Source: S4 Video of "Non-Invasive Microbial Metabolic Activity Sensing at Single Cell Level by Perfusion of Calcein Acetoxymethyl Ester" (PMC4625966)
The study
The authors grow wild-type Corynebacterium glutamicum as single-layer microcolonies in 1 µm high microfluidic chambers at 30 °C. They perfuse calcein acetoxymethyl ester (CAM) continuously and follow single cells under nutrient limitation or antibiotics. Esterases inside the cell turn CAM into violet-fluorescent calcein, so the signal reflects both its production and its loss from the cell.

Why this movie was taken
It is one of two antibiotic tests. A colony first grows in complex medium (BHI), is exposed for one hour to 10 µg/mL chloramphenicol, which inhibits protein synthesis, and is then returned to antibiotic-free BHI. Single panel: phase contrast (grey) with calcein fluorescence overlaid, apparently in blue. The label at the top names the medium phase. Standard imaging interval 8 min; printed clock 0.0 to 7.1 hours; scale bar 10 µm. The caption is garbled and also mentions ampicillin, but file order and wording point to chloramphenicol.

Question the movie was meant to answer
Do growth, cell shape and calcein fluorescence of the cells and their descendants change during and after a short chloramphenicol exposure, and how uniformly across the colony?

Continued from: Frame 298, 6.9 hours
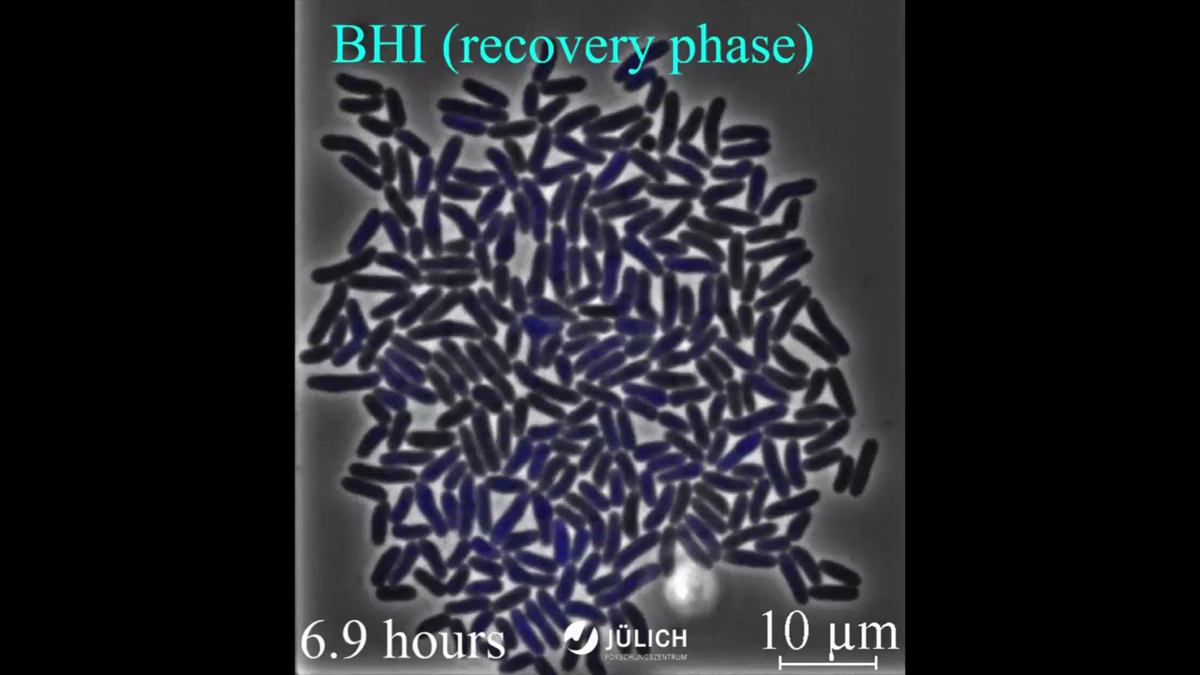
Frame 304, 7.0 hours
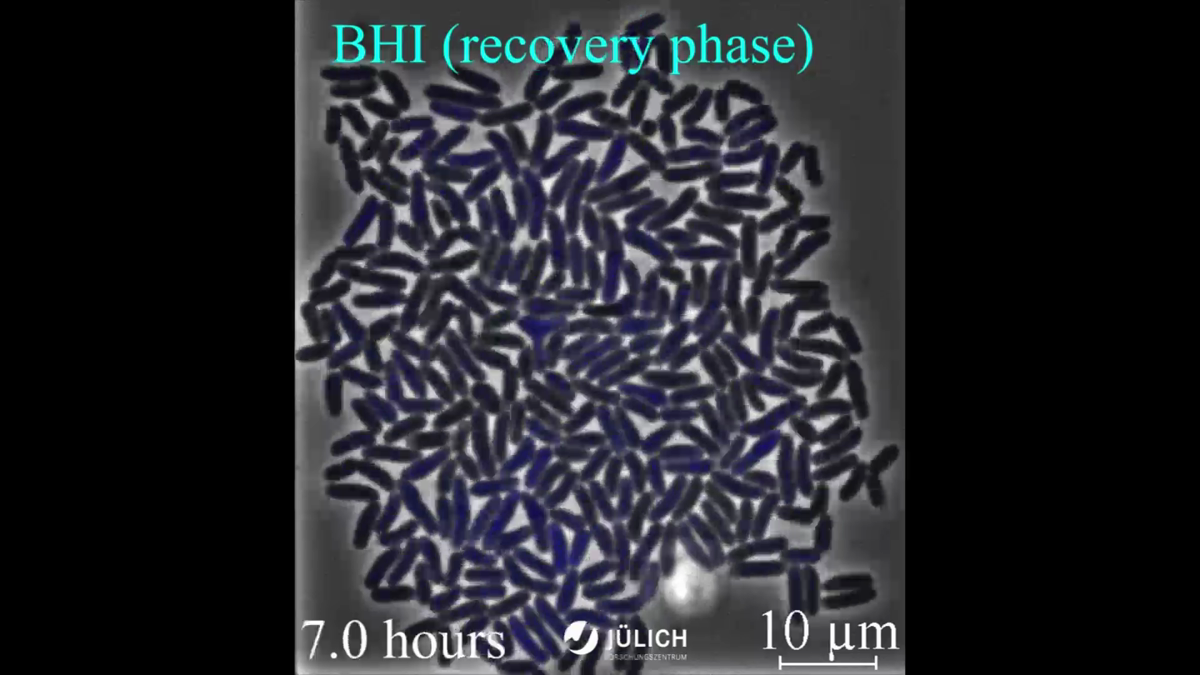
The colony is still growing exponentially at 7.0 hours, almost five hours after the drug, and another burst of snapping brings it to at least 300 cells, near what 50-minute doubling predicts. The long left-margin rod that had passed 7 µm without dividing is replaced by an upright rod and an angled neighbour, supporting the late-septum explanation. The outer rod of the free right-margin pair opens into a V, and two upright rods near the upper margin become shorter cells. Growth and turning also pack rods into the gap left of centre.

Calcein persistence still varies: the bright rod below and right of centre is pushed outward by about 2 µm yet keeps its signal, while most marginal cells divide while dim. Compression makes smaller brightness changes unreliable here. The central calcein patch stays put and undiminished, wedged between rods; free dye would diffuse away and a leaking cell would fade, so an intact, perhaps tilted or out-of-focus cell that is not diluting its dye is likelier. The short, broad left cell keeps its size and its weak calcein, while the dark central cell still holds almost none.

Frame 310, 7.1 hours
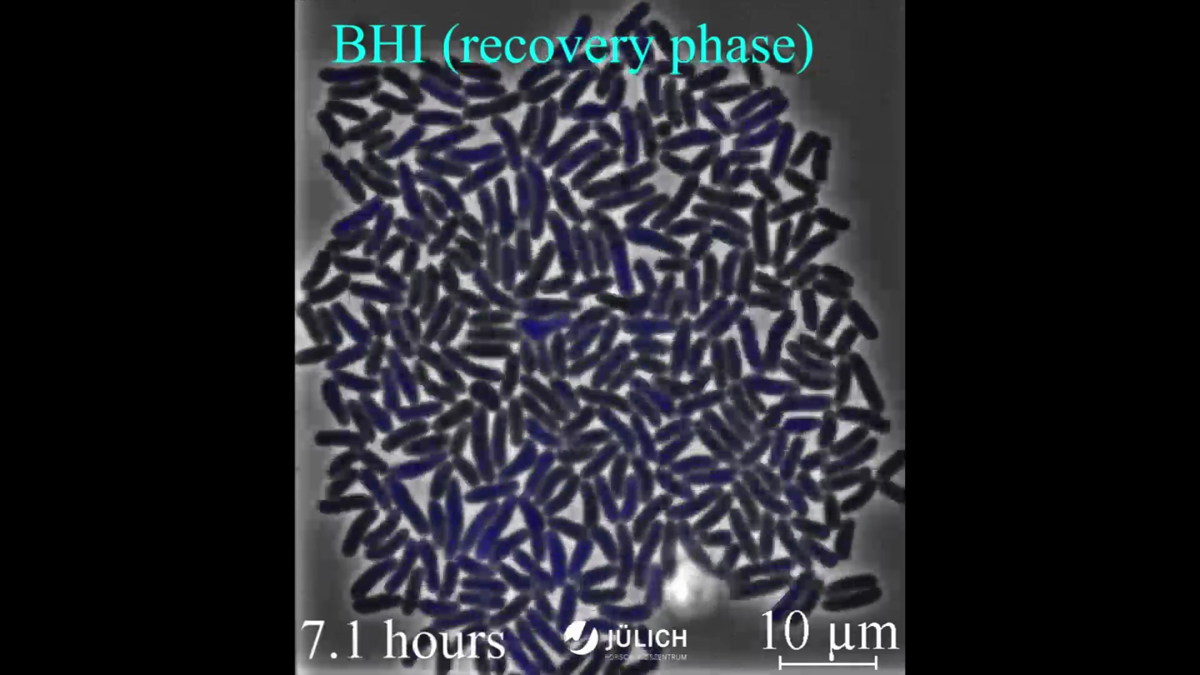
The colony ends the film in exponential growth, five hours after the drug was removed. Another burst of separations brings it to at least 330 cells, as 50-minute doubling with some cells leaving the view would give, and growth pushes the V at the right margin partly out of view.

Above the centre, a long bent rod whose lower half already held more calcein, with a sharp step at mid-length, has probably split into a bright lower daughter and a dimmer upper one. This again fits a septum closing, and dye levels diverging, before separation. The bright left-margin rod turns outward and keeps its signal, while other edge cells divide dim.

The central calcein patch flattens and loses its stem as neighbours close in, yet its signal does not fall. It is probably an intact cell squeezed or tilted among its neighbours, though trapped debris cannot be excluded.

The dark central cell remains tapered, about as short as at 6.5 hours and almost calcein-free, so it is probably dead or permeabilised without having burst. The barely growing broad left cell holds weak calcein and seems alive. With these exceptions recovery is widespread, but calcein never becomes uniform.

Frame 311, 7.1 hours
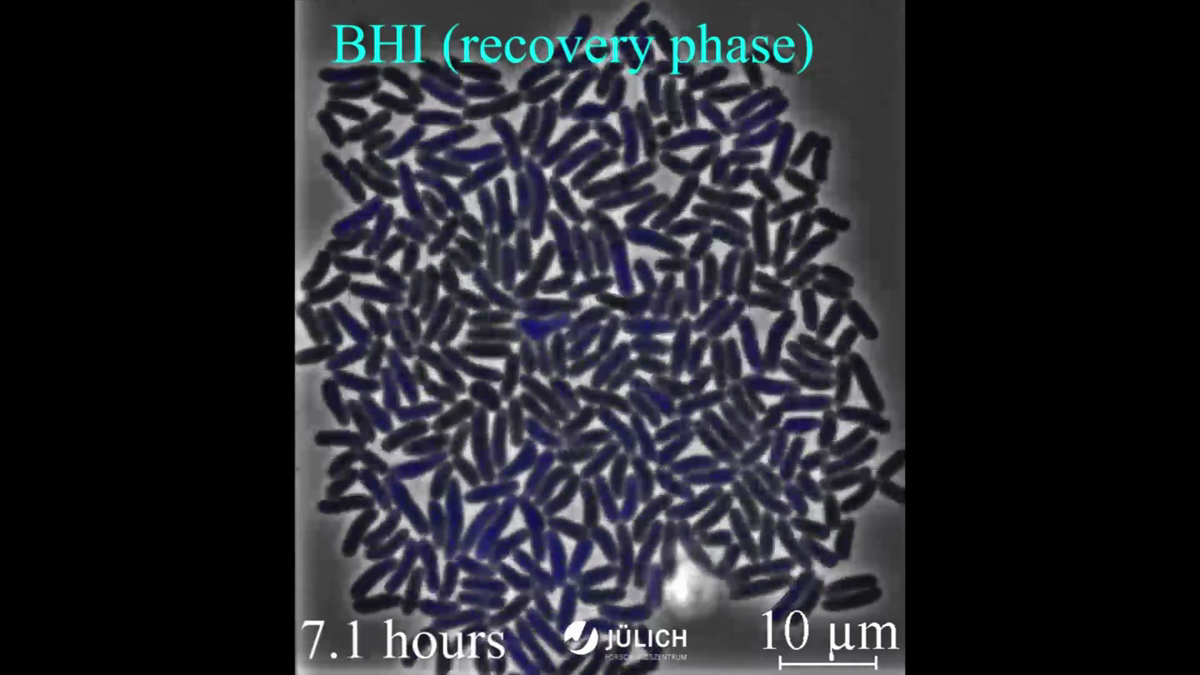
The colony shows no visible change. Every rod, the tapered dark cell and the central calcein patch keep the same position and signal, and the clock still reads 7.1 hours. At a 50-minute doubling, eight minutes would add roughly 12% more cells with several snaps, so this is almost certainly the same final image held, not growth arrest.

The end state therefore stands: a one-hour block of protein synthesis was reversible for nearly all of the lineage. Descendants are dense rods of ordinary length, and calcein is low to moderate and uneven from cell to cell. Calcein already differed between cells before the drug, and the untreated BHI colony of the same study also ends with a dim margin and scattered brighter inner cells, so most of the final unevenness need not come from chloramphenicol. The movie cannot separate CAM entry, cleavage and export as its source.

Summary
*Corynebacterium glutamicum* rods elongate, close a septum and snap apart into angled daughters, building a single-layer colony. Intracellular esterases release calcein from CAM, so brightness reflects entry and cleavage against export and dilution. Two founders became four cells by 0.3 hours and eight by 1.1 hours, around the switch to chloramphenicol. Division then stopped and elongation fell after about 1.4 hours from about 4 to 1–2 µm per hour, without lysis. Calcein rose briefly at 1.3 hours, then fell about sevenfold by 1.8 hours. Blocked protein synthesis probably depleted growth and division proteins; the colony's total dye also fell about fivefold, so loss exceeded production.

After washout, elongation quickened after about 2.3 hours and most division followed by 3.0–3.7 hours, with one cell first exceeding 10 µm. Calcein returned faintly by 2.9 hours and to most cells by 4.6 hours. Biomass growth regained its pre-drug pace only after about 4.2 hours. The colony then doubled roughly every 50 minutes, from about 42 cells at 4.6 hours to at least 330 at 7.1 hours, with calcein always uneven. The last frame is probably a held image.

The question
Partly answered. Division stops and growth slows reversibly: the eight cells do not divide from 1.1 to 2.7 hours but keep lengthening slowly. Rods stay smooth, become unusually long around 2.9–3.7 hours, then return to ordinary length by 4.6 hours. Calcein collapses in all eight cells by 1.8 hours and returns unevenly after 2.9 hours. Arrest of division was therefore uniform, and growth recovery nearly so, but calcein recovery was not.

This movie has no untreated colony, but the study's other movies help. In untreated BHI, brightness falls only about a third from 1.1 to 1.8 hours with total dye level, as dilution predicts, so the collapse here goes beyond normal decline. In the ampicillin colony calcein rises during exposure, so a drug switch alone does not lower it. Each is a single colony and dye flow was not checked here. The untreated colony also ends with a dim margin and scattered brighter cells and doubles in about 55 minutes, so late unevenness and final growth rate need no lasting drug effect.

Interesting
Calcein can differ between the two halves of a rod before they snap apart, first in an inner cell at 2.7–2.9 hours and most clearly in the left marginal pair at 5.9–6.2 hours, threefold. A septum has probably closed early, leaving sisters with unequal export, permeability or cleavage. I am fairly confident of separate compartments, but not of the cause. Membrane staining with photobleaching of one half, then export mutants, would test both.

Elongation recovers before division, and delayed divisions then come in waves until about 4.6 hours. Division proteins may be rebuilt more slowly than the polar growth machinery. The order is clear; the mechanism is a guess. Tagged FtsZ and DivIVA, with a nucleoid marker, would test it.

Two daughters lose nearly all calcein around division and then hardly grow, while their sisters keep theirs. One is the short, broad cell cut off at 5.1 hours, which regains weak calcein by 6.9 hours and seems alive. The other is half of a bright central rod that empties between 6.3 and 6.5 hours, turns dark and narrow, and is probably permeabilised without bursting. Both arise three hours or more after washout from parents that looked healthy, so direct drug damage is unlikely but not excluded. Propidium iodide and a nucleoid stain, with matched untreated colonies, would show whether they are leaky or lack DNA.

